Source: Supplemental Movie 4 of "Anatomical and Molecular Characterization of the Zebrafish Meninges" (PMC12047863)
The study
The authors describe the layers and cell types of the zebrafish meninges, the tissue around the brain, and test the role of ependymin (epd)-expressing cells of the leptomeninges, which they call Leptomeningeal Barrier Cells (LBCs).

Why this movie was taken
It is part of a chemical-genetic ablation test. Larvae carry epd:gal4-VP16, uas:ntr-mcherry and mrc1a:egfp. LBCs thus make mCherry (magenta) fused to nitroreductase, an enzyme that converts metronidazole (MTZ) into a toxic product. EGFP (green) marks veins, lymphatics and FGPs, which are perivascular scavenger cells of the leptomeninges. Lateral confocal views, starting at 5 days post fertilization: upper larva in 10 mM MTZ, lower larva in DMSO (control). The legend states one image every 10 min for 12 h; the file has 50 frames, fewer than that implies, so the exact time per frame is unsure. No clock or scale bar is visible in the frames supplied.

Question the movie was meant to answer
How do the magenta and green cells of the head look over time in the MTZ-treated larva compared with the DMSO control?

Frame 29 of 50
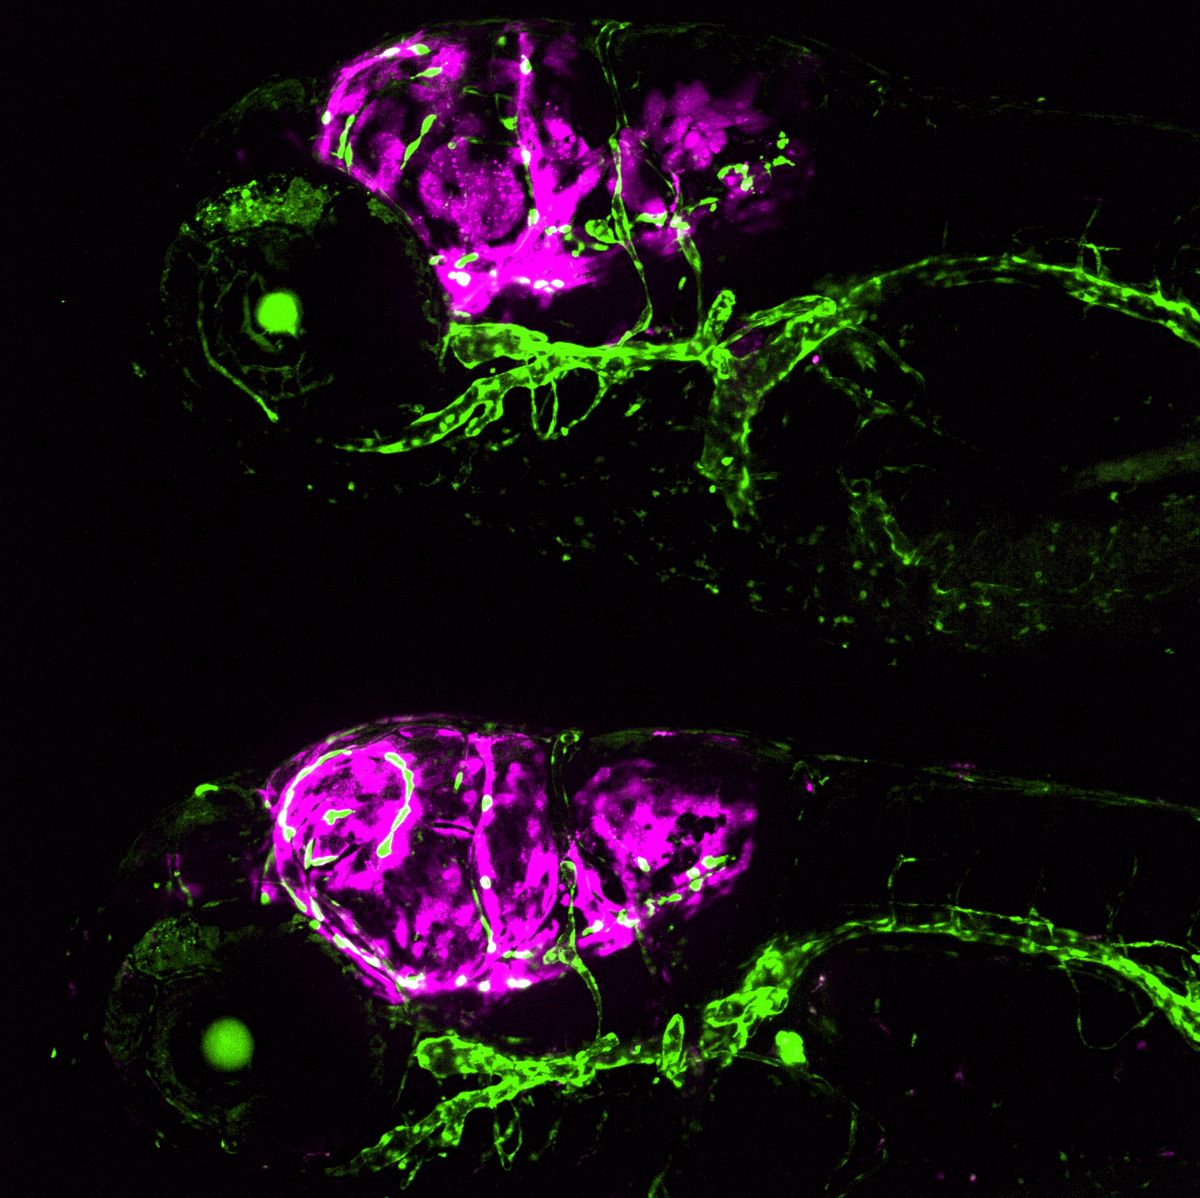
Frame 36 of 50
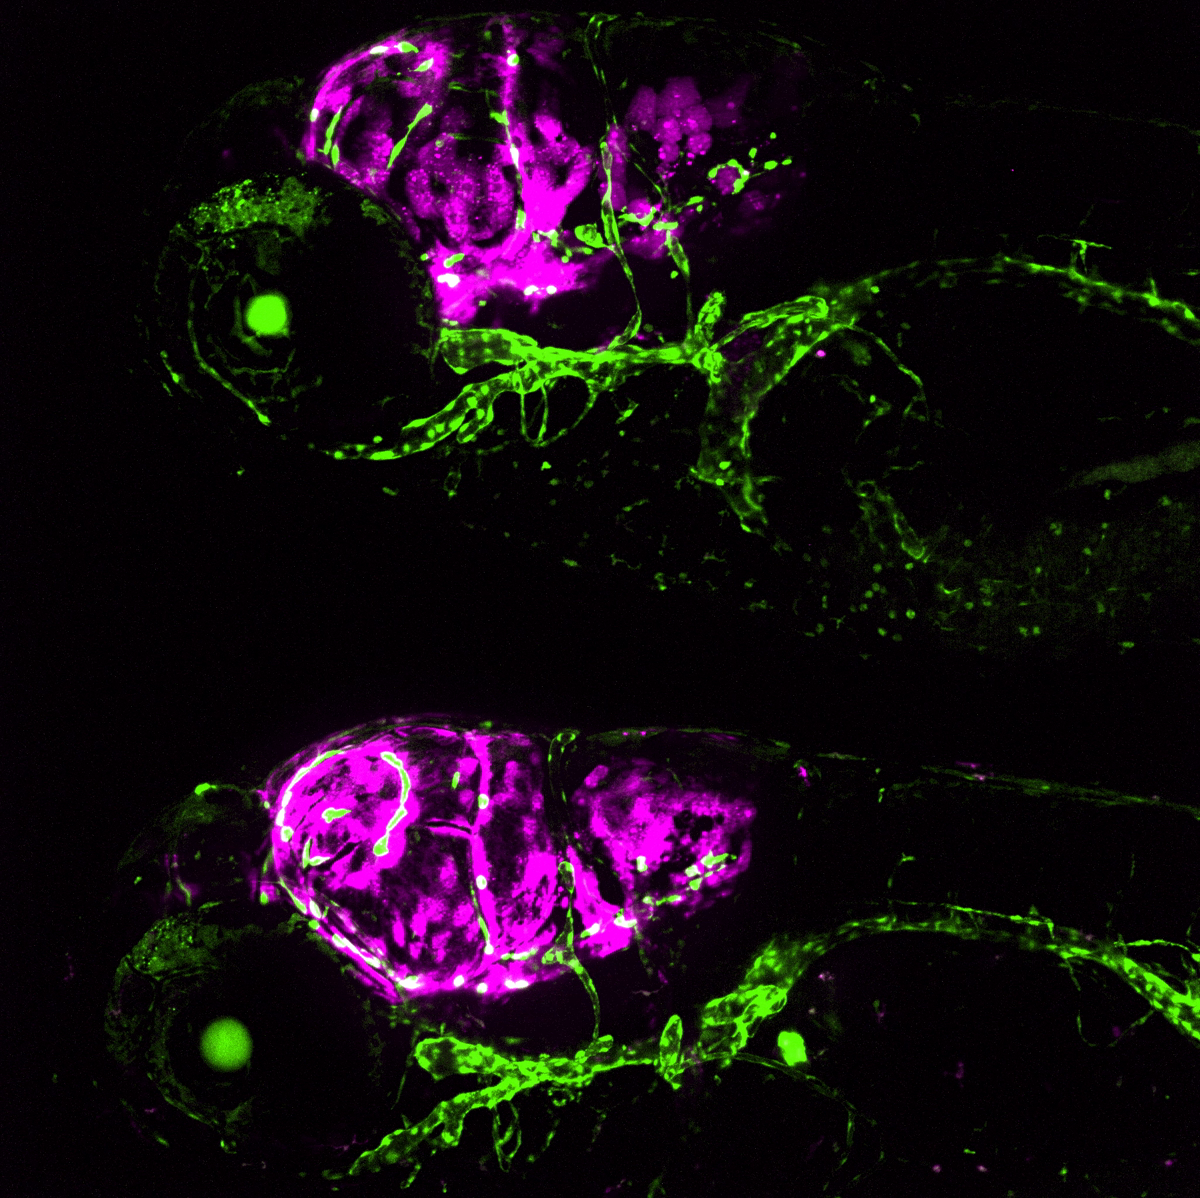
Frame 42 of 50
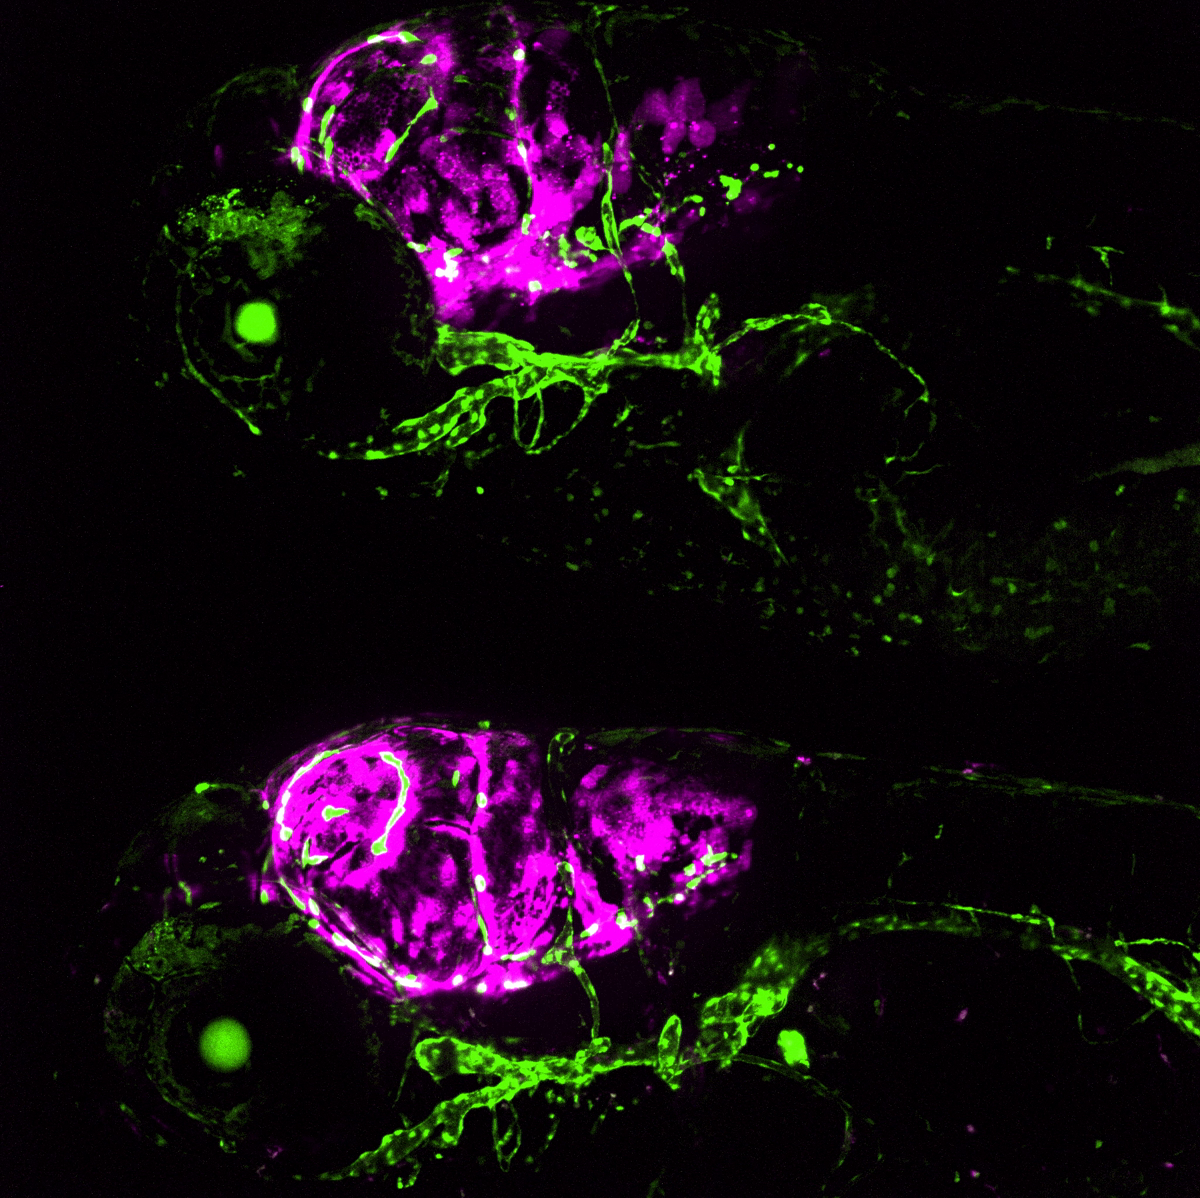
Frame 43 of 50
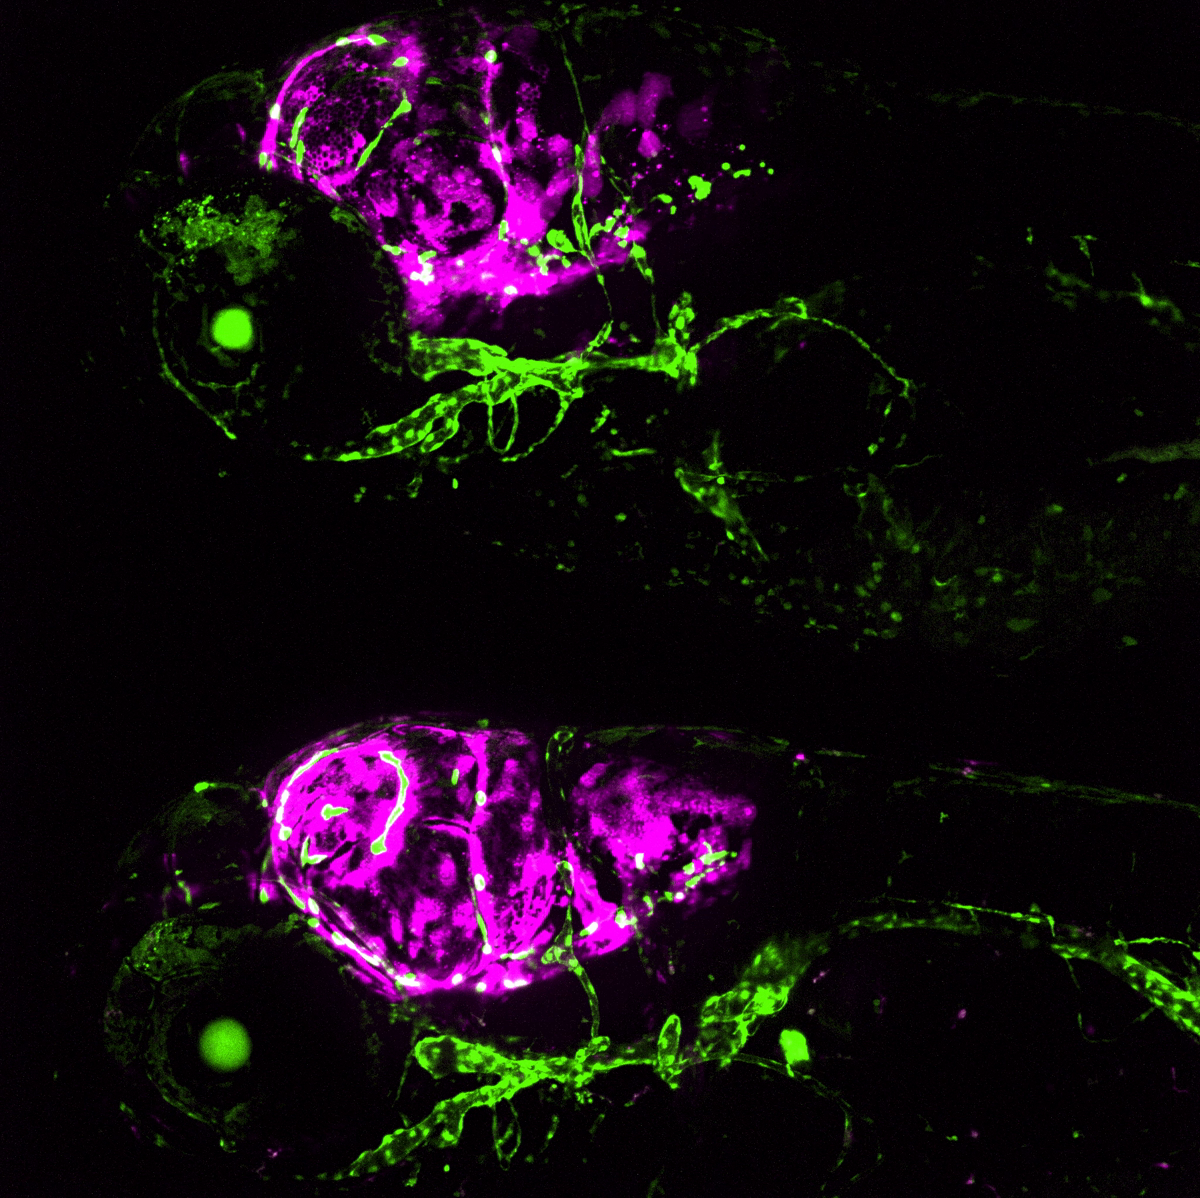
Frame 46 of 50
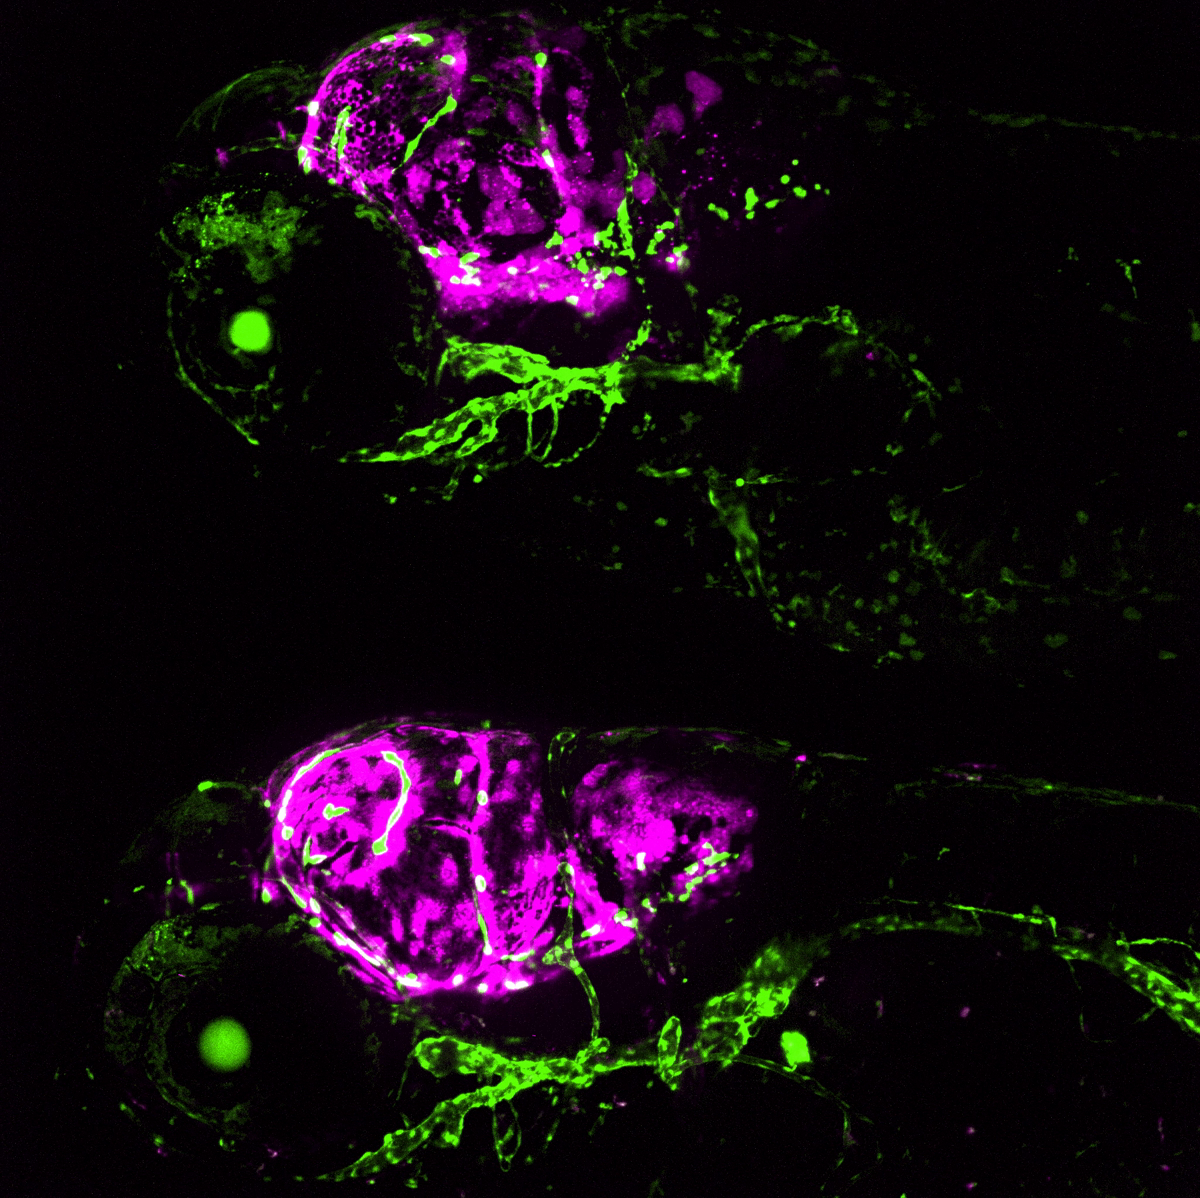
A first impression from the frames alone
An EGFP-positive arch closes around one mCherry body, then becomes a compact clump without visible cargo. Frames: two EGFP lobes join as an arch, form a horseshoe around a rounded mCherry body through frame 40, and by frame 41 are a clump with no mCherry visible inside. Known: the authors report FGP phagocytosis of dead LBCs in adults. Inference: this may be larval FGP engulfment, perhaps by joint action of two cells or one bilobed cell. mCherry usually resists acid, so such rapid disappearance fits expulsion, collapse or a view change better than digestion.

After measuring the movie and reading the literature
Scavenger cell cups a dying neighbour, then crumples
In one drug-treated fish larva, a scavenger cell lay in an open horseshoe around one swollen dying cell and crumpled in the frame when that cell vanished, but two dying cells that no scavenger touched vanished just as suddenly, so this looks more like loss of a support than a meal.

Two tests this claim needs could not be run: a z-stack to show that FGP and LBC touch, and a dye to show that the LBC membrane ruptures. What follows rests on one projected movie of one treated larva.

FGPs are scavenger cells lying among the LBCs. The first reader saw an FGP arch close round one LBC and become an empty clump, perhaps larval engulfment. The arch is real. Two EGFP pieces connect at frame 27 and form a horseshoe, clearest at frames 35-40, round a smooth mCherry body. Between frames 40 and 41 the body falls from 97 to 12, and the arch changes shape more than at any of the 24 earlier steps measured (overlap 0.29 against 0.63-0.88). Large head motion starts one frame later.

But the arch does not close: 230-260 degrees, with the same side open. The body neither shrinks nor loses total mCherry before it goes, and the clump holds little. Two of two measured round LBCs with no EGFP at the edge also go in one step, though one leaves bright puncta. So FGP contact is not needed for such a loss. Rupture explains it best but is inferred.

The collapse has a published parent. In PMC11220022, ablating ependymin-positive cells from 5 dpf makes these scavengers collapse from strips to ovals without TUNEL signal, and ablating sox10 cells does not. The source paper shows debris inside adult FGPs and larval FGP loss, not this event.

Is the crumpling tied to the single LBC? I measured four LBC losses at three FGP sites. One of four gave a compact clump. In three of four the step was that FGP region's largest shape change so far among usable steps; in the fourth, at 27-28, it was not (0.64, after 0.56 one step earlier without a tracked loss). This count was made after seeing the events, so it is a lead only.

Against my reading: three bodies are lost together at 40-41, so a shared trigger or small local shift is possible. White puncta near FGPs in Fig. 8I allow some larval debris uptake. My test for retained cargo failed its positive control. The larva's FGPs and vessels are beaded by frame 50, so general injury may contribute.

Engulfment of this LBC is not supported, and a failed cup is not excluded. What is left as new is the timing between one FGP and one LBC.

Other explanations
1. Abortive phagocytic cup; the LBC bursts before closure. For: horseshoe contact; mCherry-rich spots overlap the arch; adult FGPs contain LBC debris; white puncta beside FGPs in Fig. 8I allow some larval uptake. Against: coverage gains only 30 degrees over six frames and the same gap persists. About 0.18.
2. Completed engulfment and digestion. Against: no closure, no shrinkage, clump median mCherry 16-19 at frames 41-44. About 0.02. Uptake of small debris is not excluded.
3. Expulsion of an intact body. Against: no displaced round body beside the clump at 41-42. About 0.02.
4. View or focus change. Against: motion starts one frame later and neighbours persist. About 0.03. But three tracked bodies (arch, one EGFP-free, one by a vessel) are all lost at 40-41, so a small local movement or a shared trigger cannot be wholly excluded.
5. FGP injured or dying in a failing larva. For: wide beading of FGPs and vessels by frame 50. Against: no muLEC apoptosis in the published ablation, another line. About 0.05 as sole cause; it may contribute.

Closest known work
Nearest: PMC11220022 (opened). Same cells under other names (mLSC, muLEC), same kind of ablation and stage, same collapse from strip to oval in time lapse, with a sox10 ablation control. Its movie was not viewed. Left as new: timing of one FGP's crumpling to the loss of the one LBC it cupped.
PMC12047863 (source, opened): adult debris uptake; no larval step.
PMC11840724 (passages opened): mouse leptomeningeal lymphatic cells engulf apoptotic erythrocytes; other species and target.
PMC8067019 (passages opened): review of scavenging.
PMC5423774, PMC5457137, PMC8584359, PMC4464654: listing only, not opened.

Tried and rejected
View change at 41: rejected. Cup closure: tested, not found. Cargo kept after frame 41: rear hindbrain EGFP objects have mCherry medians 5-37 and at most 6% of pixels above 150. Its positive control failed: in movie 6 the overlap fraction was 0.34 in MTZ and 0.28 in control at frame 440, so it cannot tell cargo from overlying LBC; adult cargo rests on the authors' images.
Added test: a third FGP site. Its smoothed mCherry peak falls 133 to 59 at 27-28 (the position jumps to a neighbouring dimmer body) and 56 to 23 at 29-30; IoU at those steps is 0.64 and 0.38. IoU at frames 16-20 there is 0.00-0.67 because little EGFP lay in the window, so those steps were not used. IoU at the arch is also low at 41-42 (0.39), during head motion. A check coverage counts neighbouring EGFP and was replaced by a check. Movies 1, 3 and 5 were not opened: none is a larval ablation.

